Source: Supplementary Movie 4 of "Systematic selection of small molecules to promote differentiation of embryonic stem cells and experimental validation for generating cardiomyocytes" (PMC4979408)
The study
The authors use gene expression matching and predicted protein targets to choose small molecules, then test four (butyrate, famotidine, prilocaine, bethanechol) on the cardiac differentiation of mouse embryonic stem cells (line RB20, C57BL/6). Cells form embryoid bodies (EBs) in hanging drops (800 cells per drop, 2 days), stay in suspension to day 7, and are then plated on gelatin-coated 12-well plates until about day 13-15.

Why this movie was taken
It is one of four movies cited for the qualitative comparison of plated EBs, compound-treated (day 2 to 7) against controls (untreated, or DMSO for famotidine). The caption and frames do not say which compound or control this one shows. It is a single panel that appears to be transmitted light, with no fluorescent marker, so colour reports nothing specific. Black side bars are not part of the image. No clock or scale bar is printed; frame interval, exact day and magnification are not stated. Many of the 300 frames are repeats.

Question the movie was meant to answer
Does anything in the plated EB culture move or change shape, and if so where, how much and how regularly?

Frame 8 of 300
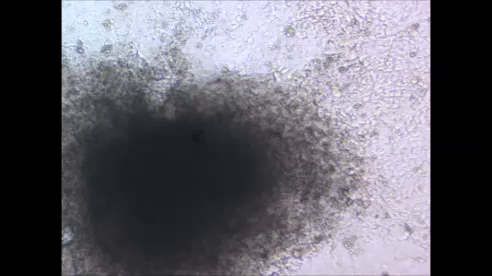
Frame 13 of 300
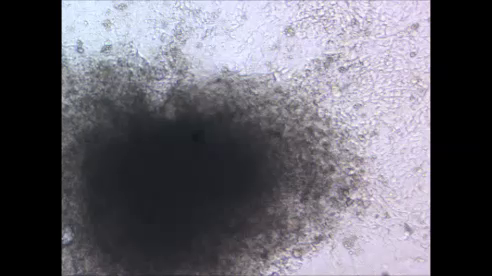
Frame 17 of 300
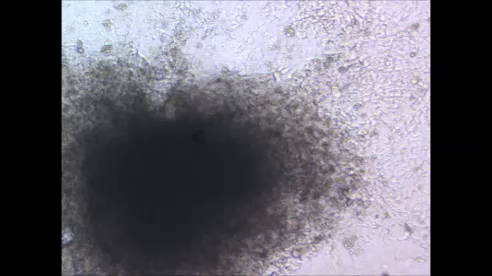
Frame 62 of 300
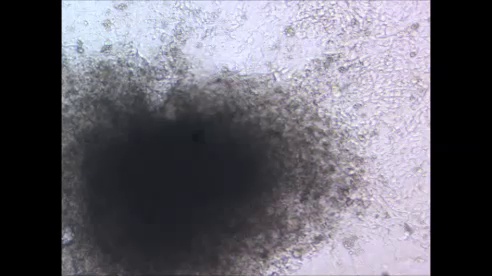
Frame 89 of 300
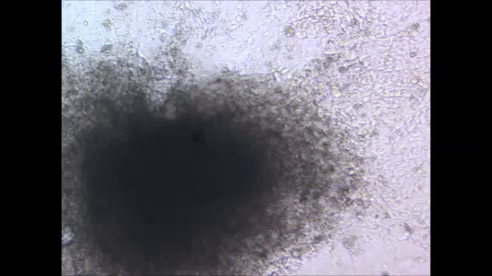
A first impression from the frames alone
Two separated foci in one embryoid body beat in a sustained two-to-one order. Seen in frames (timings from the notes): the patch contracts 18 times and the opposite flank 9 times. Exactly two patch beats separate successive flank beats, and each flank beat comes 4 to 9 frames after a patch beat. The kymograph shows the repeated patch beats. The background asks only whether anything moves, so an ordered relation between two foci goes beyond its question. Inference: either every second excitation is blocked between the foci, or a slower flank pacemaker is entrained by the patch. Two free-running pacemakers near this ratio remain possible but would have to hold phase across all nine cycles.

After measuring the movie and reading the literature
Two beating patches keep a two-to-one rhythm
In one clump of cells derived from mouse stem cells, a fast-beating patch and a slower patch on another side kept a two-to-one order for all nine slow beats filmed, but the movie is too short to tell whether they are linked or are two steady clocks whose rates happen to match.

What cannot be shown comes first. Coupling between the two foci needs a long recording, voltage or calcium imaging, or a cut or gap-junction blocker; none exists here. The stricter null I could run leaves coincidence open.

What is seen: in one plated mouse embryoid body, two separate areas of the fringe contract. One, around the notch, pulls inward to a point near x130, y75. The other, along the right and lower flank, converges near x245, y245. The open sheet stays still to within 0.01 pixel. The patch beats 18 times and the flank 9 times, at the first reader's frames. Two patch beats lie between flank beats in 8 of 8 gaps, and 9 of 9 flank beats come 4 to 9 frames after a patch beat. Leaving out the first interval, the period ratio is 1.994 +/- 0.019. On 9 of 9 skipped patch beats the flank shows no step, where an injected response of one tenth of a beat was detected. Evenly spaced images and codec timing rule out a video artefact as the source of the order.

Why it happens is untested. Independent steady clocks of arbitrary ratio match the pattern in 0.3-3% of simulations, which favours coupling. But clocks with a ratio between 1.9 and 2.1 match in 3-30%, and clocks at exactly 2 in 6-80%, depending on jitter. Both foci share a long first cycle, which may be a cut; without it the interval correlation is only 0.38. Paired amplitudes correlate at 0.63 with n = 9, too few to be firm.

In the other movies 2:1 order appears in 0 of 3. Movies 1 and 3 have one rhythm. Movie 2 has two foci at a ratio of about 1.46, with no sustained locking at five ratios tested, though short stretches lie near 3:2. So separate foci recur, and they need not lock.

I put weak coupling at 62% and two matching clocks at 30%. Within or alongside coupling, entrainment of a slow flank pacemaker and 2:1 block cannot be separated; the early last beat that starts in the lower flank leans to the former, on 1 of 9 beats.

The paper reports only greater contraction, calls the movies subjective, and plots no beating. The nearest work opened shows 2:1 to 4:1 entrainment between grafted and host heart tissue. What remains new is a single unproved example within one embryoid body.

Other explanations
1. Two uncoupled steady pacemakers near 2:1: about 30%. For: simulations above; Movie 2; only nine cycles. Against: needs a ratio close to 2 by chance; shared long cycle 1.

2. Coupled, slow flank pacemaker entrained by the patch: about 35%. For: variable delay; early last beat starting in the lower flank (1 of 9 beats). Against: no free flank rhythm was recorded; the start-site evidence is a single beat.

3. Coupled, 2:1 conduction block: about 27%. For: no flank step on 9 of 9 skipped beats to within 10% of a full beat; fixed order. Against: delays 4-9 frames; changed start site on the last beat. No flank step on skipped beats is equally expected under rivals 1 and 2, so it does not choose among them.

4. Mechanical triggering of the flank by the patch: about 5%. Against: no flank displacement at patch beats, though the core is opaque.

5. Video artefact producing the beats or order: about 3%. Against: opposed local fields, still background, evenly spaced images, beats not on codec refreshes. Separately, the long cycle 1 alone may be a recording fault: its images change like other quiet stretches, against a freeze but not against a cut.

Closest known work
Nearest: PMC12477673 (opened, passages): human stem-cell heart tissue grafted in rabbit heart shows intermittent entrainment at 2:1 to 4:1, with drifting delay when not entrained. Same: a slower tissue following a faster one at whole-number ratios, judged from delay. Different: graft and host, calcium and ECG, many records. Left as new: two native foci within one plated mouse EB, seen by motion, one example, coupling unproved.

PMC12900431 (opened, passages): human stem-cell heart spheroids under periodic stimuli show N:M locking explained by phase resetting. Different: imposed stimuli.

PMC4736407 (opened, passages): ES-derived cardiomyocytes on electrode arrays, propagation block looked for and not found.

PMC4710702 (opened, passages): regional calcium synchronisation in human iPS clusters; no ratio locking in passages read. PMC8633008, video contraction of mouse EB areas, and PMC7210299, coupling of differentiating cells: no two-focus ratio in passages read.

From memory only, not tested: electrode-array work on mouse ES-derived cardiomyocytes describing propagation failures resembling heart block; my search did not retrieve it.

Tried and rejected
- Codec refreshes as false beats: excluded by per-block measurement.
- Repeated frames making the order: 133 images evenly spaced.
- One beat seen twice by tissue pull: the fields converge at different points and times; the area right of the notch is pulled slightly towards the flank during flank beats.
- Flank response to skipped beats: none in 9 of 9, with injected 10% responses recovered.
- A claim I withdrew: that Movie 2's foci drift freely. R = 0.06 tested only 1:1, which is low for any unequal rates. Re-tested at 3:2, 4:3, 7:5 and 10:7: whole-movie R 0.06-0.25, with about 2 cycles of drift against 3:2. Stretches near 3:2 reach R 0.5-0.6, so brief partial locking is not excluded.
- Freeze in cycle 1: images change as in other quiet stretches; a cut is not excluded.
- A contraction travelling round the fringe: not seen in maps of selected beats; opaque core, coarse sampling.

